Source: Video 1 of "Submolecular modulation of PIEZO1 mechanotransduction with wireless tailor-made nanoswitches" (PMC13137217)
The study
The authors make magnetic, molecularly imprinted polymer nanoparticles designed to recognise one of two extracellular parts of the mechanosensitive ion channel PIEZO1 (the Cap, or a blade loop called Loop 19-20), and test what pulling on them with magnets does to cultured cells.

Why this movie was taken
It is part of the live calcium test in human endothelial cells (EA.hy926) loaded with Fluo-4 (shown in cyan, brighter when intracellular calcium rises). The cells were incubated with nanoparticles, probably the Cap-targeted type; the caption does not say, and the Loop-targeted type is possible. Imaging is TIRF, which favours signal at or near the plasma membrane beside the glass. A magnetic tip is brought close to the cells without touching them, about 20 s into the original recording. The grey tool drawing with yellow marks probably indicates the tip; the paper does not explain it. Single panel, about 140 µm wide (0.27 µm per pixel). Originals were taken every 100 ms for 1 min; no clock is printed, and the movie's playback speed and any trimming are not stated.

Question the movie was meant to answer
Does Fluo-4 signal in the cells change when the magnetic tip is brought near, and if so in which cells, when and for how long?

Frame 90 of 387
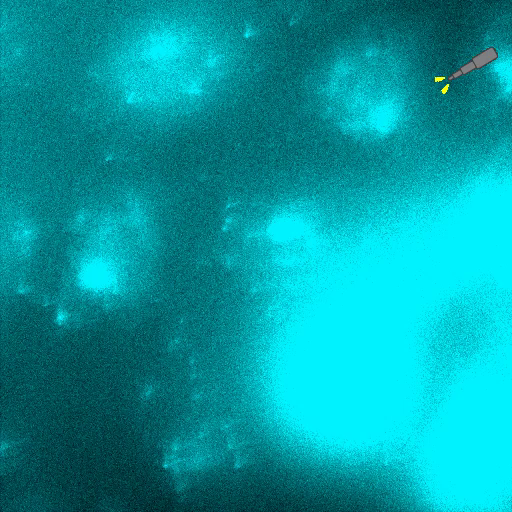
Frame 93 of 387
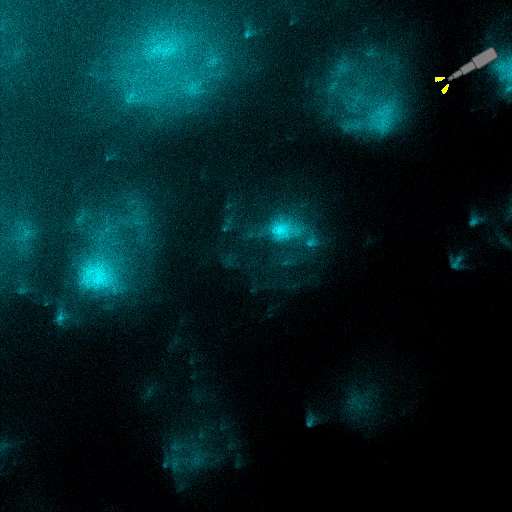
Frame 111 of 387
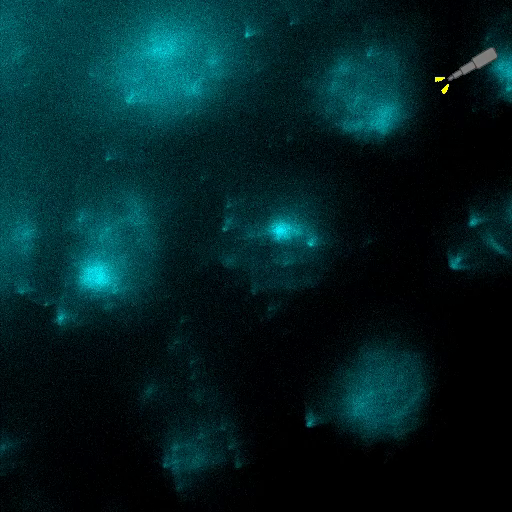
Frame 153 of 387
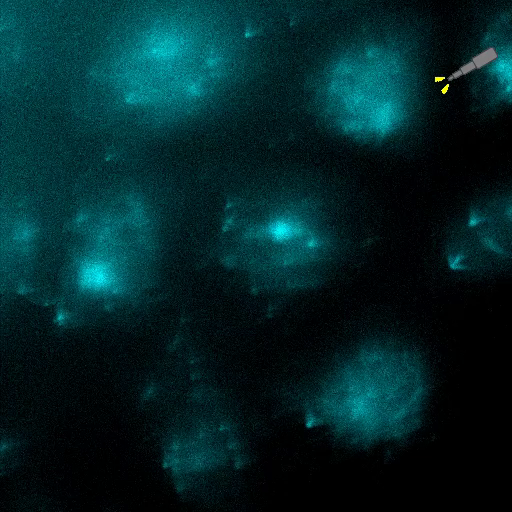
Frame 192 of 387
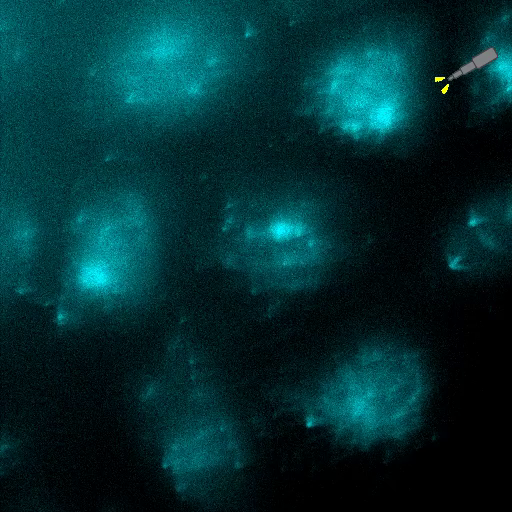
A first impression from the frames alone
Response delay grows roughly in proportion to distance from the first two responders, closer to a constant-speed relay than to one magnetic pull. Seen: the isolated and edge cells rise at about 96-102, the rounded, central and lower cells near 147, the left cell near 186, and the left-edge and upper-left cells at about 213-228. By my rough estimate of cell centres, these later groups lie about 50, 80 and 105 µm from the nearer first responder. Delay after the flash therefore rises about evenly with distance. The cell behind the drawing is an outlier, starting early (117-126) at about 50 µm. Known: magnetic force falls steeply with distance but acts on all cells at once, whereas ATP or relayed ATP release gives travelling delays. Inference: simple diffusion from one source should slow more with distance, so an even delay hints at relay by intermediate cells. Nine cells in one movie with approximate positions cannot settle this, and slow threshold crossing under weaker force could imitate it.

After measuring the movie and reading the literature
Calcium rise sweeps across cells after magnet approach
In one field of nine cells, the calcium rise after the magnetic tip arrives starts on the right and reaches cells further left progressively later, which looks like a spreading signal, but whether that signal simply diffuses or is relayed by cells is untested.

What cannot be settled comes first. No purinergic blocker, perfusion, tip position or frame clock is available, so cause and mechanism are untested. Relay against diffusion was tested and came out mixed.

What is seen: all nine followed cells brighten after the flash, in an ordered sweep. The edge and isolated cells start at 94-98, the cell behind the drawing at 125, central, rounded and lower cells at 147-151, the left cell at 189, left-edge and upper-left cells at 219-228. In the seven later cells onset follows distance from the nearer first responder (Spearman 0.93), with the two furthest swapped. The first reader's measurements are right.

The delays are real timing. Six of seven later cells stay flat until their own onset; the left-edge cell's baseline fell, so it is less secure. A synthetic early rise was detected on time in six of six traces. Within cells, onset runs away from the lower right in three of eight, moderately in one, unclear in two and opposite in two. Video 2 has a comparable sweep, though it starts long after the first flash and one faint region precedes it. Video 3 has no sweep but also no flash.

The reader's inference, even delay and therefore relay, is neither refuted nor established. A line from the nearest responder meets the flash time and predicts left-out cells well (11.6 frames), but its reference cells were picked by their onset. From one source starting at the flash, distance squared does better than distance (17.1 against 25.4 left-out), as diffusion would. Video 2 also prefers distance squared. Nine cells do not decide.

Independent magnetic pulling remains possible: relative rise falls with distance (rho -0.81) and latency could lengthen as force drops. Flat baselines followed by sharp rises speak against it. Tip contact is a further rival for the trigger: two bright spots at the right edge vanish across the flash while two nearby stay. The paper says the tip did not touch cells.

Fig. 4A averages cells and plots maxima, so this order is not reported; the Fig. S3 image could not be opened. The nearest known result is the astrocyte wave spreading by ATP diffusion across cell-free areas; endothelial waves after poking or injury are also known. New is only the magnetic-tip setting. The useful caution, for this field, is that up to seven of nine responders could be bystanders.

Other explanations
1. Tip contact or fluid disturbance of the edge cell as the trigger, instead of PIEZO1 pull (0.4; overlaps with the best explanation). For: 2 spots vanish across the flash. Against: authors state no contact; one cell, cut by the frame; pulled particles could detach it. Untested.
2. Regenerative constant-speed relay (0.25, part of the spreading-signal total). For: linear R2 0.96 with intercept at the flash, better left-out error from nearest responder. Against: reference cells chosen by outcome; one-source-from-flash fits and Video 2 favour squared.
3. Independent magnetic pull with longer latency under weaker force (0.3). For: delay goes as distance to the power 2.3-3.0 from a lower-right source, and dF/F falls with distance. Against: flat baselines then sharp rises in 6 of 7; absolute rise shows no relation to distance among the later seven (rho 0.00).
4. Tip moving slowly across the field (0.1). One flash, no recorded position; not excluded.
5. Gap-junction spread (0.05). Cells look separated; dim processes may touch.
6. Pure detection, drift or flicker artefact (<0.03). Injection and registration tests are against it. A simple left-right gradient fits worse than distance (R2 0.75 against 0.96; left-out 27.8 against 11.6 frames).

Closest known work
Nearest: PMC5640625 (opened in passages). Astrocytes touched by a pipette give waves at 22.6 µm/s near and 9.3 µm/s far; the far part is ATP diffusion and reaches reporter cells in cell-free areas. Same: local start, distance delay, spread across gaps. Differs: astrocytes, deliberate contact, drug tests.
PMC3531288 (opened in passages): poked HUVEC chains, response time grows with distance, about 17 µm/s; gap-junction model, touching cells.
PMC13738708 (opened, abstract-length): laser injury in endothelium; slowing front consistent with ATP diffusion.
PMC8548913 (opened in passages): Piezo1-Pannexin1 and ATP release in cholangiocytes; spread by P2X4R; no magnet.
Search listing only, not opened: PMC2857883, PMC13037106, PMC11163773.
Left as new: only the setting, an ordered sweep after a magnetic tip approaches cells carrying PIEZO1-targeted particles, not found in the searches made.

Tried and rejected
Detection bias from bright background: not supported by injection test (6 of 6 on time), though brightness correlates with distance. Slow creep: absent in 6 of 7; left-edge baseline fell. Drift: none. Left-right position alone: worse. Constant speed against diffusion: conflicting, left undecided. 3D pulse release: no better (rms 12.3). Source position: poorly constrained, often at the search limit. Matching Fig. 4A's 4 s image to a frame: inconclusive. My earlier statement that amplitude does not follow distance was wrong for dF/F and is corrected. Checks failed and were rerun.

